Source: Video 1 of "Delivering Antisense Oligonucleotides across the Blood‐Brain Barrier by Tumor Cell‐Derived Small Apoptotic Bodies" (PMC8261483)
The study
The authors load an antisense oligonucleotide into small vesicles collected from apoptotic tumor cells, inject them into the tail vein of mice, and ask whether and how they reach brain tissue. Part of the work is live two-photon imaging of the brain in anaesthetised mice (the study used male C57BL/6J).

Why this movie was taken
It belongs to the set-up of the live imaging. The skull was thinned with a dental drill to make a viewing window, and 10 kD dextran was injected intravenously to label the blood. The single green channel is most likely this dextran; the paper does not state its colour. The labelled vesicles (Cy5 oligonucleotide) are not mentioned for this movie, and no second colour is seen in the two frames checked. One panel, no printed clock or scale bar. The frame interval for this movie is not given; the vesicle recordings were scanned every 220 ms (results) or 120 ms (methods) for 20 min.

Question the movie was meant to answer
What can be seen of the brain's blood vessels through the thinned skull after dextran injection, and how does the view behave over time?

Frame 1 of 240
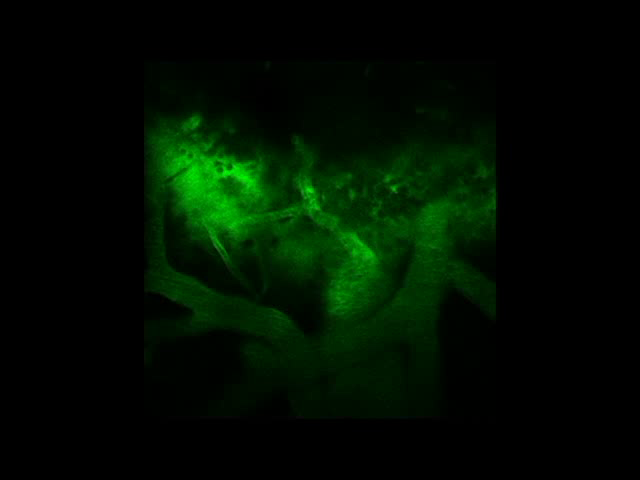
The blood plasma of a living mouse brain surface is carrying the injected 10 kD dextran (the likely source of this signal), so it outlines the lumens of vessels beneath the thinned skull. Broad trunks merge with one another, probably pial or dural veins collecting blood from the cortex, and a narrower branched vessel opens into a wider segment. Fine streaks across the wide lumens fit red cells, which exclude dextran, sweeping through labelled plasma as the laser scans, so blood is probably flowing; one frame cannot give direction or speed.

In brain vessels, endothelial tight junctions and scarce transcytosis normally hold back a tracer this size. Vessels of the dura and skull marrow are leakier. Here a bright, diffuse patch lies outside any clear vessel wall beside the thin branches, with small round dark bodies inside it, probably cells that exclude the dye. I read it as dextran pooled in dura or marrow tissue, though injury from drilling could also cause it. It does not by itself show an opened blood-brain barrier. The mottled patches near the other large trunk may be similar tissue.

The recording tests whether vessels stay visible, perfused and stable enough to later follow injected vesicles, and whether dextran spreads further.

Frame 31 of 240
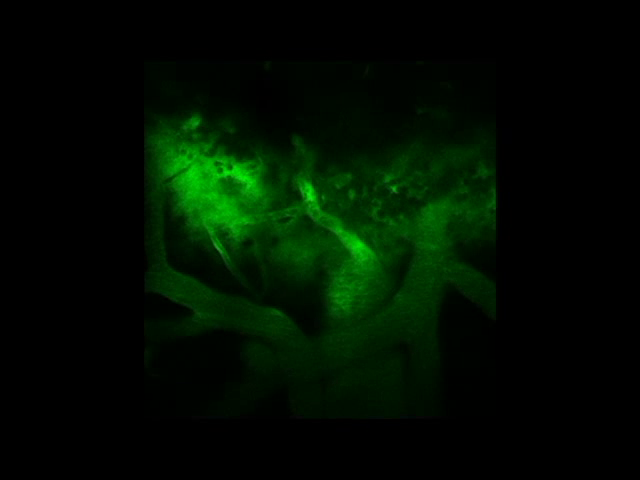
Blood keeps moving through the narrow branched vessel, and its mix of cells and plasma changes as it goes. Early on, dark, cell-sized gaps crowd the lumen at and just past the branch point, probably red cells or small clumps excluding dextran. Later the stretch leading into the wide segment is smoother and brighter, as if more plasma and fewer cells fill it. Individual cells cannot be followed between these frames, so direction and speed stay open. The side branch, the thin vessel below the dextran-rich patch and the thin loop also brighten and dim, the last two most strongly together around frame 13. The tissue around them keeps its place and nearly its sharpness, so uneven filling with plasma and red cells explains this better than focus, and I would not call it a change in vessel width.

The large trunks keep their calibre and streaked lumens. The dextran-rich patch does not visibly spread, and the round dark bodies inside it stay in place, so they are probably resident tissue cells rather than circulating ones. That favours dextran already pooled there over a fast, ongoing leak, but does not identify the tissue.

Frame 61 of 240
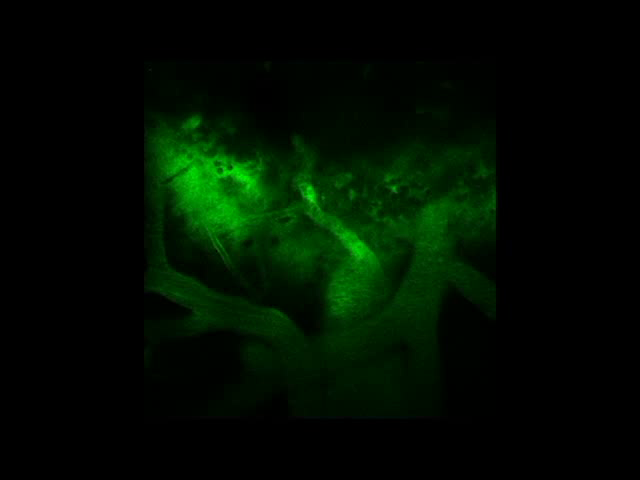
The narrow branched vessel carries a mix of plasma and cells that keeps changing. The smoother, plasma-rich filling noted earlier is interrupted: dark, cell-sized gaps appear in the stretch leading into the wide segment and sit near its mouth until about frame 60, then largely clear again by the end, so they were a passing fluctuation rather than a trend.

The clearest event comes around frame 58. The side branch almost loses its dextran signal for one scan while the segment above the branch point fills brightly, and both change again by frame 61. The surrounding tissue holds its depth, so a column of red cells probably fills the branch as plasma fills its neighbour.

Blood also seems to sort itself across the lumen. The segment above the branch point ends with bright margins around a darker core, and the thin vessel below the dextran-rich patch ends as two fine parallel lines. In small vessels elsewhere, red cells travel near the axis and leave a sleeve of plasma at the wall; dextran held at the wall could look similar. The thin loop fades too, probably from its blood content, since nearby tissue stays sharp.

The large trunks keep their calibre, and the patch does not spread.

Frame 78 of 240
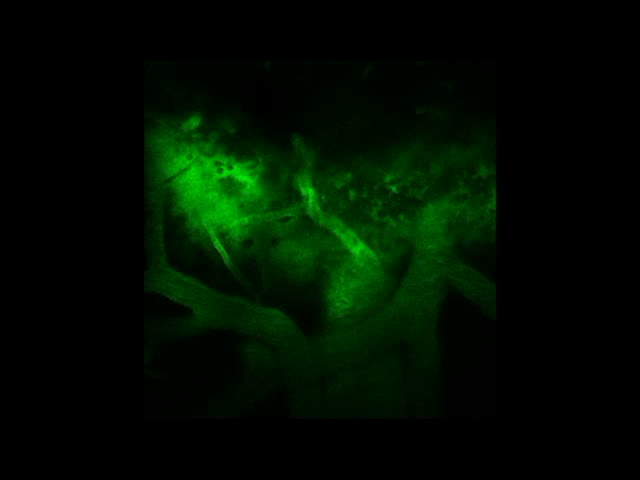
The thin vessel below the dextran-rich patch loses its dark core: its two fine bright lines persist at first, then give way to a brighter, more filled lumen. The round dark bodies in the patch stay equally sharp and the tissue does not shift, so plasma has probably replaced a column of red cells. That supports reading the earlier paired lines as a plasma sleeve around cells, although dextran at the wall is not excluded. The side branch brightens as well, while the lower part of the thin loop becomes hard to follow.

The narrow branched vessel keeps carrying uneven blood. Its stretch near the wide segment turns smooth and bright, then regains dark, cell-sized gaps by the end. Inside the wide segment, fine, fairly parallel streaks become patchier, with curved bands at the far end. Slower or mixing flow where the lumen broadens could do this, as could a different arrangement of cells caught by a new scan.

The large trunks keep their calibre, and the patch shows no clear spread, so vessels remain trackable without evidence of a growing leak.

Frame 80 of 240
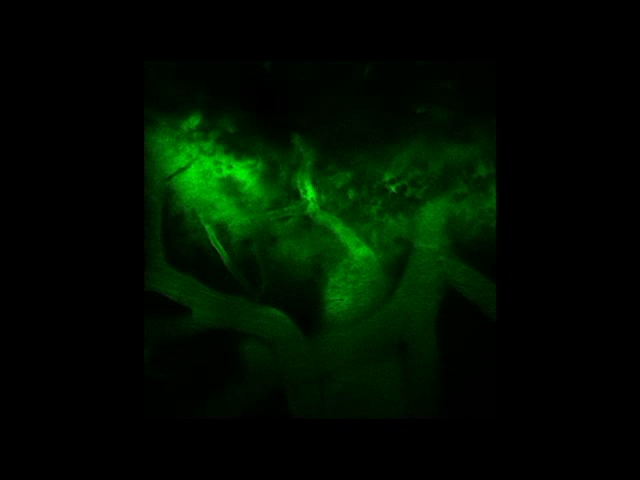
The tissue beneath the window moves through the focal plane, while blood keeps flowing. In one step, several structures change together: the ring-like body in the dextran-rich patch almost vanishes, its neighbouring dark bodies blur but stay in place, and a dark cleft across the patch sharpens. The patch, the thin vessel below it and the mottled area all slide slightly in the same direction, so the whole tissue has been displaced. Breathing is the probable cause; so fast and coordinated a change does not suggest dextran spreading or cells leaving.

The thin vessel again shows two fine lines around a darker core, and the side branch now does too. This fits plasma, or dextran at the wall, around a red-cell column, with focus affecting how well it is resolved. Dark, cell-sized gaps crowd the branch point, while the stretch downstream toward the wide segment looks smoother. That segment regains fairly parallel streaks, weakening my earlier suggestion of slower or mixing flow.

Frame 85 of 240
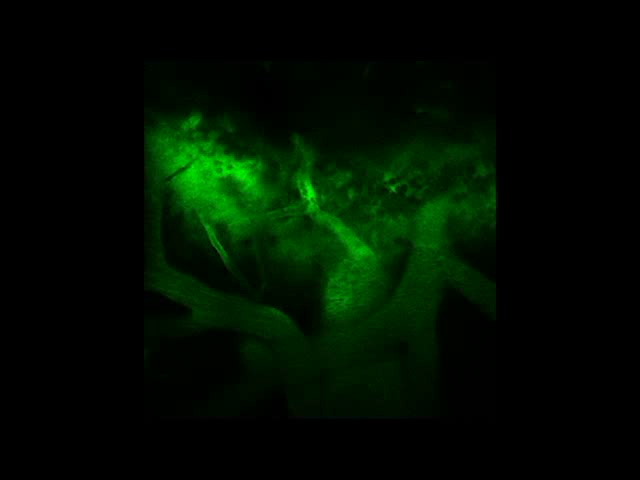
The vessels and tissue do not change over this short interval because no new scan was recorded: the movie shows each scan for about six frames, and this is still the scan that began at frame 80. The dark, cell-sized gaps at and just above the branch point and the streaks in the wide segment keep the same arrangement for that reason, so this stillness cannot be read as stopped flow or as cells stuck to the wall. At earlier changes of scan, the lumen pattern was rearranged while most of the tissue looked the same, as expected for red cells carried by flowing blood.

The paired bright lines of the thin vessel and side branch, the dark bodies in the patch and the calibre of the trunks belong to that same single view. They add no new evidence about how long the tissue stays displaced, or about a slow leak.

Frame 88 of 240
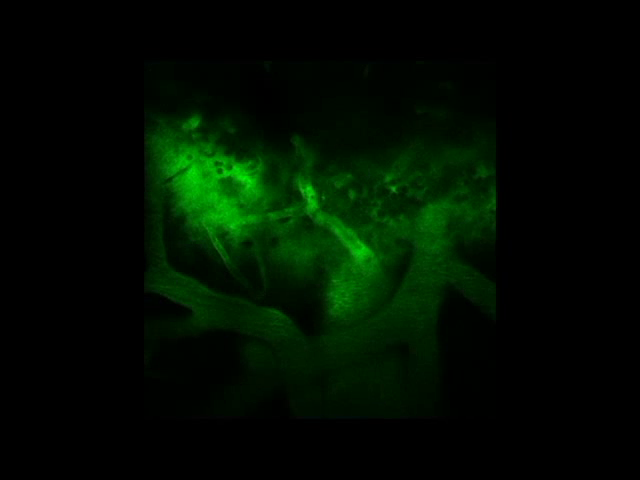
The tissue returns in a single step to the depth it held before frame 80, then holds still because the same scan is repeated. The displacement therefore lasted about one scan, which fits a brief movement such as breathing rather than a vascular response. In that step the round dark bodies in the dextran-rich patch sharpen in place, the thin loop becomes clearer, and the thin vessel below the patch dims. The side branch changes from paired lines to a fuller lumen that can be followed into the patch's edge. It may supply or drain that tissue, or merely cross it. The patch's brighter lower margin arrives in the same step, which argues against fresh leakage.

The dark bodies beside the side branch and near the loop, outside the lumens, keep the places they have held since the start and look a little sharper. They are probably resident cells excluding dextran, visible against a faint haze of tracer in the tissue or out-of-focus light.

The stretch toward the wide segment now shows bright margins around a darker core, consistent with a red-cell column. With the tissue back at its earlier depth but the lumen pattern new, continuing flow remains the best explanation.

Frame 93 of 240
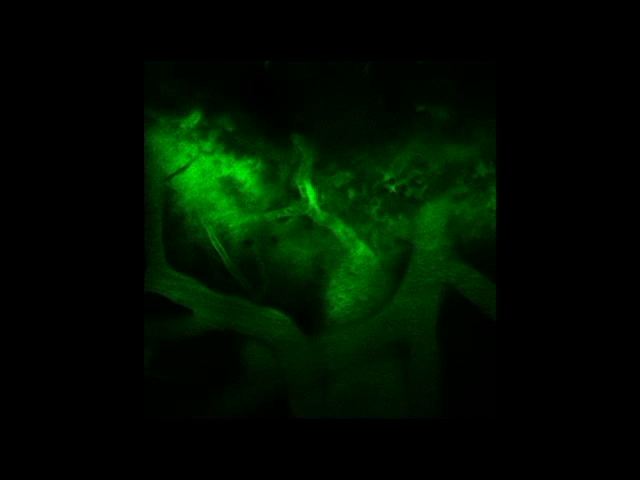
The tissue returns towards the depth seen around frame 80, which supports a recurring movement such as breathing rather than a vessel response. In one step, the cluster of round dark bodies in the dextran-rich patch almost vanishes, the dark cleft sharpens and lengthens, the thin loop fades, and the thin vessel below regains paired lines around a darker core. The patch's lower margin also dims, so its earlier brightening was not dextran spreading. The cells beside the side branch stay in place, only fainter.

Just above the branch point, the scattered dark gaps give way to two side-by-side strips: one bright and plasma-rich, the other dim with bright edges. Plasma-rich and cell-rich streams may run together with little mixing, as laminar flow in small vessels allows, but a second vessel overlapping at this depth would look similar. This arrangement barely changes afterwards, as a held scan would explain, so it says nothing about flow speed or direction.

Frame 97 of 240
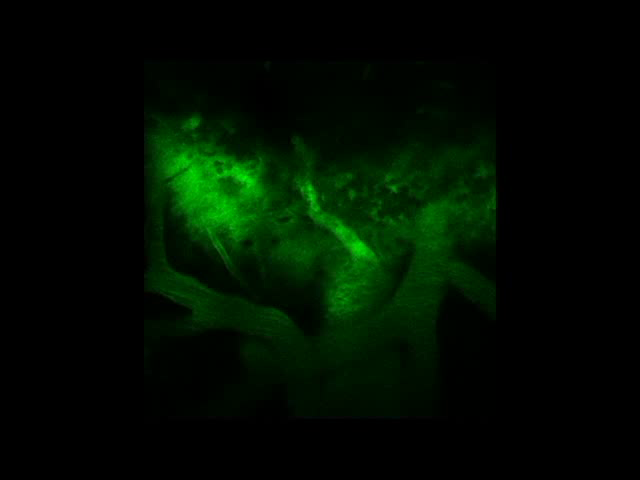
The side branch all but drops out of view as the tissue moves back, for the most part, to the depth seen at frame 88. Two of the round dark bodies in the dextran-rich patch sharpen again, but the third stays faint, so the return is incomplete. At frame 88 those bodies were sharp while the branch was also bright, and the tissue around the branch looks much the same now, so depth alone does not explain the loss well. Red cells filling the branch are likely, with the small remaining shift contributing. Closure cannot be excluded from one scan.

The dark body beside the side branch stays put with a bright rim, supporting a resident cell outside the lumen. The patch's lower margin brightens as it did at frame 88, again without convincing spread.

Above the branch point, the side-by-side strips give way to one dimmer, uneven, speckled lumen, which weakens my separate-streams reading and leaves overlap at another depth at least as likely. Plasma-rich blood still fills the mouth of the wide segment brightly, so blood entering near the branch point may have become richer in red cells before the blood downstream. The large trunks keep their calibre.

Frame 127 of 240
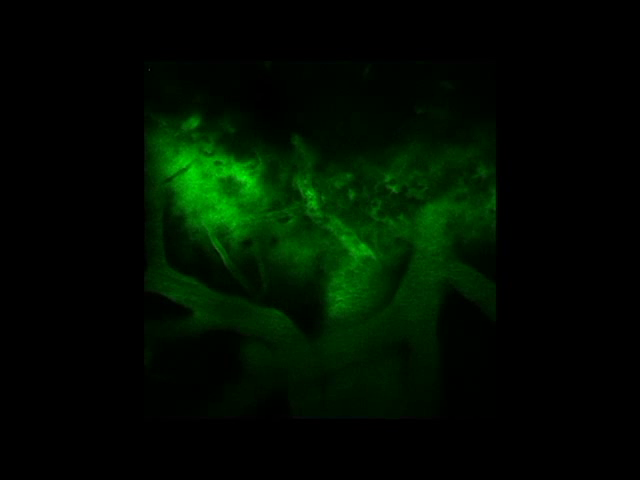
Blood in the narrow branched vessel becomes richer in red cells and stays so. The plasma-rich filling toward the wide segment lasts one scan, then the lumen dims by about a fifth and turns mottled, and later dark, cell-sized gaps gather at the branch point. The tissue beside the vessel dims by only a few percent, so cells excluding dextran explain this better than fading tracer. The segment above the branch point and the side branch had already dimmed by frame 97, about one scan before the stretch downstream. This hints that blood runs toward the wide segment, but one sequence cannot prove it.

The side branch is still open: it stays faint, then shows paired bright lines around a darker core along its old course. The same red-cell-rich blood could keep it dim.

The tissue also drifts slowly in depth. Two of the three round dark bodies in the dextran-rich patch fade over several scans, the third remains as a small oval, and the ring-like outline nearby becomes clearer. Unlike the earlier one-scan jumps, this does not reverse here, and it may add to the vessel changes, though the dimming downstream comes in a single step.

The large trunks keep their calibre, and the patch shows no clear spread.

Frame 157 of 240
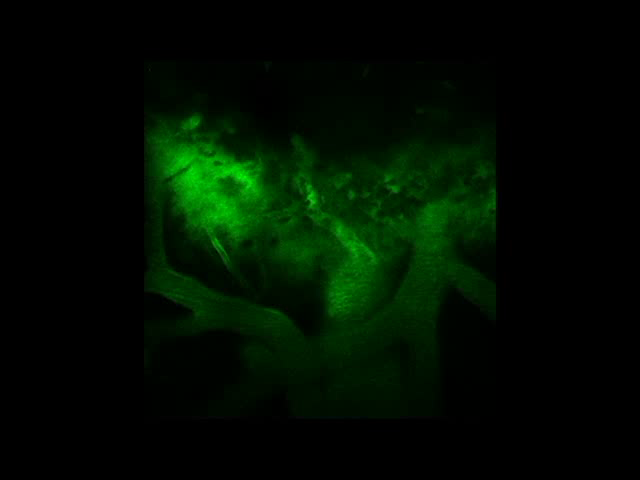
Blood keeps replacing itself in the narrow branched vessel, and here flow separates more clearly from focus. The tissue holds nearly one depth: the dark cleft and large dark area in the dextran-rich patch, and the bright-rimmed dark body beside the side branch, barely change, although the faint remnant of one round body in the patch continues to fade. Inside the lumen, the speckled filling above the branch point becomes brighter and smoother, turns mottled, then ends as a bright strip beside darker gaps. Changing mixtures of red cells and plasma explain this best, and it makes slow or wall-attached cells unlikely as the source of the gaps, though direction and speed stay hidden. The stretch downstream remains dimmer than before frame 97, so the red-cell-rich spell continues.

By the end, the side branch and the thin loop look faint and patchy without any step in the surrounding tissue. Uneven filling is therefore more likely than a depth shift or closure. The final bright strip resembles frame 93, so an overlapping vessel remains possible there.

The trunks keep their calibre, and dextran does not visibly spread from the patch.

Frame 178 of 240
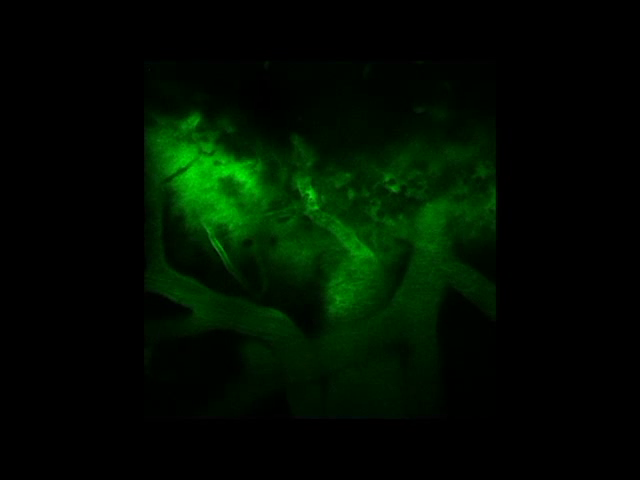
The side branch and thin loop are still open: both can be followed along their old courses, so their faintness at frame 157 was not closure. The branch resolves into two fine lines around a darker core, consistent with a red-cell column. The thin vessel below the dextran-rich patch first looks fuller, then recovers its paired lines over a longer stretch.

Above the branch point, the bright strip beside dark gaps widens into a fuller, speckled lumen. Plasma now appears where the gaps lay, so they were probably red cells within the same vessel, which makes an overlapping vessel less likely. Downstream, blood becomes more even but stays dimmer than before frame 97.

Only at the end does the tissue shift slightly, a little way toward the displaced depth of frame 80, probably with breathing. The dark cleft lengthens in that step towards the ring-like body, and the small oval dark body loses some contrast. The cleft may be a collagen bundle or another structure excluding dextran. The patch does not spread and the trunks keep their calibre.

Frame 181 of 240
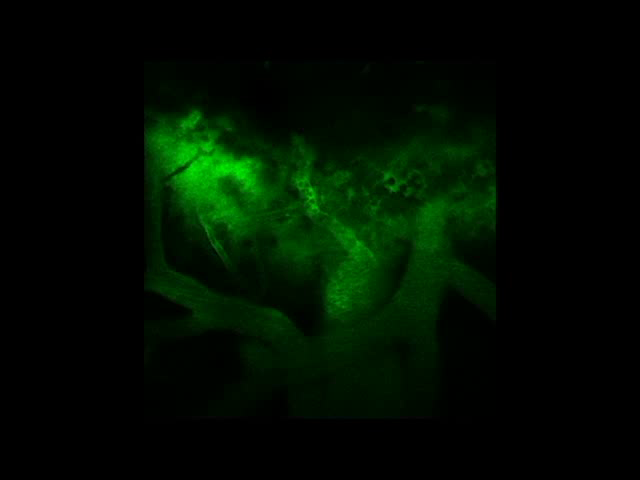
The tissue makes its largest jump so far, to a depth resembling that of frames 80 and 93, probably with breathing, and this plane shows more of the cells outside the vessels. Structures near the head of the field move clearly while those near the lower trunk hardly do, as a brief movement during one scan, or a tilt, would produce. In the mottled area near the large branching trunk, a cluster of round dark bodies sharpens, each rimmed by dextran. They resemble the bodies seen earlier in the dextran-rich patch, which strengthens the idea that both areas are similar leaky dural or marrow tissue, with resident cells bathed in tracer. Meanwhile the side branch loses its clean paired lines, the small oval body in the patch nearly vanishes, and the thin vessel dims and shifts, as an oblique vessel cut at a new depth would.

Above the branch point, the lumen becomes a honeycomb of small dark gaps outlined by dextran. These gaps are smaller than the tissue cells, so they are probably red cells separated by plasma, although focus also changed.

The trunks keep their calibre, and the patch shows no convincing spread.

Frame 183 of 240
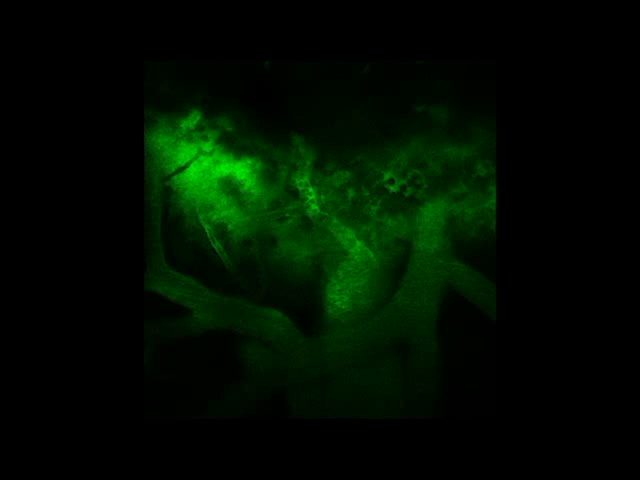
The blood and tissue show no change over these three frames because the scan that began at frame 181 is still being shown. The honeycomb of dextran-excluding gaps above the branch point keeps its arrangement, and so do the fine streaks in the wide segment, simply by repetition. This says nothing about blood stopping, and neither supports nor weakens the reading of the gaps as red cells separated by plasma.

The dextran-rimmed cells near the large branching trunk also keep their places, but with no new scan this adds no evidence that they are resident, and none against a slow leak.

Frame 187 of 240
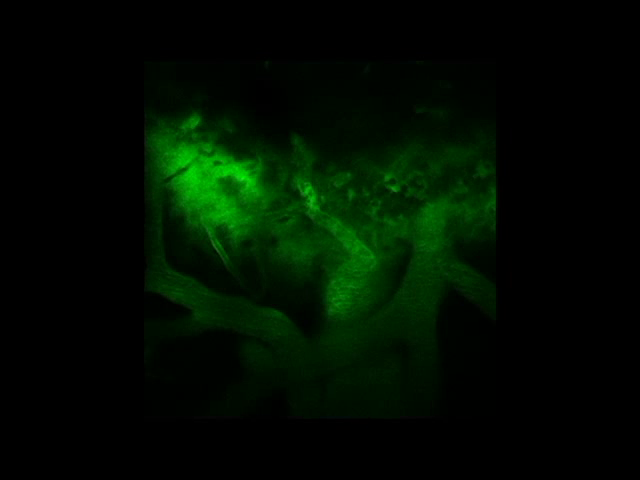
The tissue springs back most of the way from its displacement, as after a breath, and blood in the narrow branched vessel shows a new pattern in the same scan. Near the large branching trunk, the dextran-rimmed cells blur without leaving. In the dextran-rich patch, the small oval dark body seen before the jump reappears and the cleft's inner end fades, while the large dark area stays put. The thin vessel below shifts back sideways and can be followed further as paired lines, as an oblique vessel would when its depth is restored. The side branch stays open, and the dark cell beside it stays in place.

Above the branch point, the honeycomb breaks up into brighter, uneven filling, while the stretch downstream is smoother with faintly brighter margins. Red cells and plasma rearranging would explain this, though focus contributes. Because the gaps change with the scan, slow or wall-attached cells are unlikely.

The trunks keep their calibre, and the patch does not convincingly spread.

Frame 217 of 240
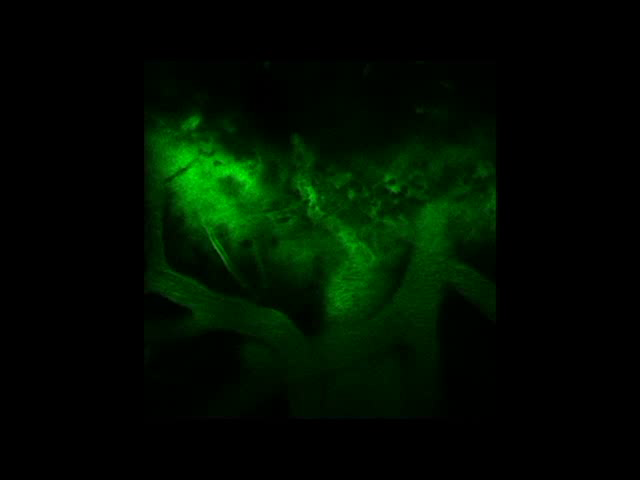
Blood keeps renewing its mix of plasma and cells in the narrow branched vessel, mostly while the surrounding tissue stays near one depth. Above the branch point, the uneven filling dims to a mottled lumen, and just downstream the smooth lumen ends patchy, with dark gaps and poorly defined edges. The stretch toward the wide segment stays dimmer than early in the recording, so red-cell-rich blood probably still fills it. Neither direction nor speed can be read.

Around frame 211 the tissue makes another brief jump, lasting one scan and then largely reversing: the cleft sharpens and the small oval body in the patch blurs. The segment above the branch point shows a bright, smooth strip in that same scan, as it did at the similar depth of frame 93. That strip may therefore come from depth, perhaps another part of the vessel or an overlapping one, rather than from a surge of plasma.

The thin vessel below the dextran-rich patch alternates between fuller and paired-line filling, which modestly supports plasma alternating with a red-cell column. By the end the thin loop loses its lower bend while one limb sharpens.

The trunks keep their calibre and the patch its extent, with no sign of a growing leak.

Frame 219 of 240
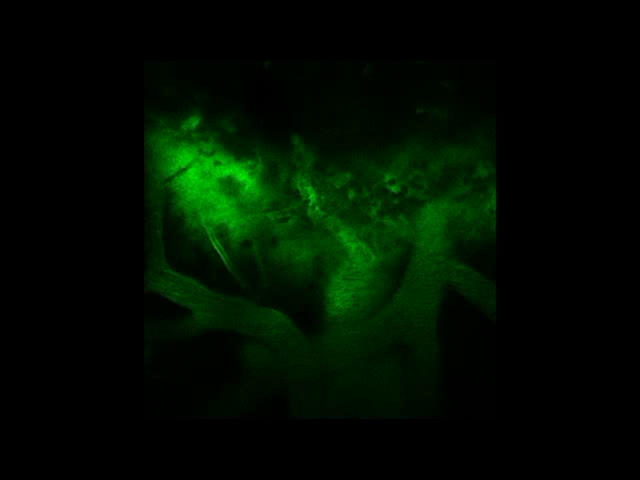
The blood and tissue show no change over these three frames because the scan that began at frame 217 is still being shown. Just downstream of the branch point, the patchy mix of plasma and dark gaps keeps its arrangement, as do the jagged bright plasma above it and the fine streaks in the wide segment. This is repetition, not stalled flow.

The thin vessel's paired lines, the dextran-rimmed cells near the large branching trunk, the cleft and the dark cell beside the side branch are likewise the same single view. With no new scan, the interval adds nothing about tissue stability and nothing against a slow leak.

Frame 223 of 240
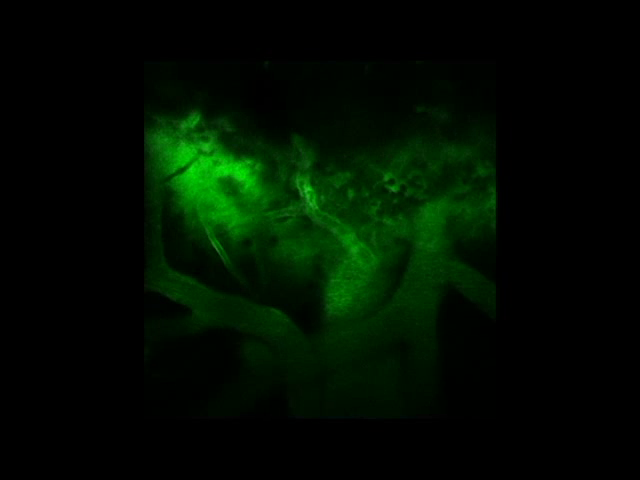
The tissue jumps to a displaced depth like that of frames 93 and 181, probably with breathing, and the narrow branched vessel shows intact, well-defined edges again. Downstream of the branch point, the patchy lumen gives way to smoother filling between thin bright margins, so the ragged edges at frame 217 did not mark wall damage or leaking dextran. A steadier red-cell column with plasma along the wall would give this pattern, though the new focus also helps resolve it. The side branch likewise brightens into paired lines that run to the parent vessel, so it remains open.

Focus clearly contributes: in the dextran-rich patch, the small oval dark body vanishes and the cleft sharpens, while the large dark area stays put. The thin vessel below shifts slightly sideways, as an oblique vessel would. Above the branch point, brighter filling beside a paler strip recurs, as at other displaced depths, so it need not mean more plasma.

The trunks keep their calibre, and the patch shows no convincing spread.

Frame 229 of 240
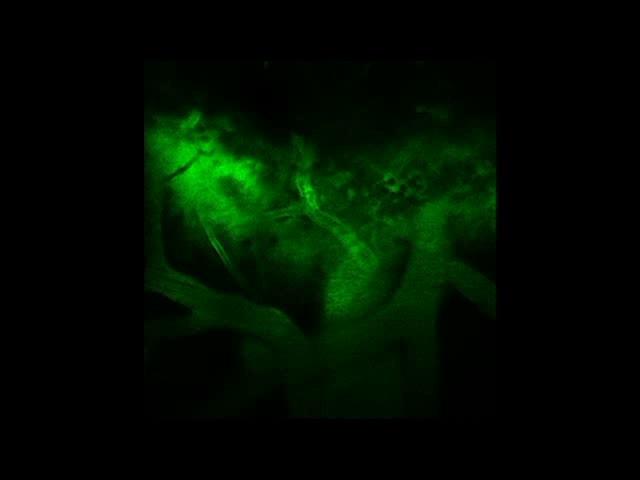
The vessels and tissue are unchanged because this is still the scan that began at frame 223. In the dextran-rich patch, the cleft, ring-like body and large dark area keep their places, and the thin vessel and side branch keep their paired lines, so the view shows both open but records no new moment.

The stretch just past the branch point looks slightly more uneven in the last frame, but this is only a refresh of the stored image: the tissue remains at the same displaced depth and the vessel pattern is otherwise the same. It should not be read as a new mix of red cells and plasma. The interval adds nothing about flow or a slow leak.

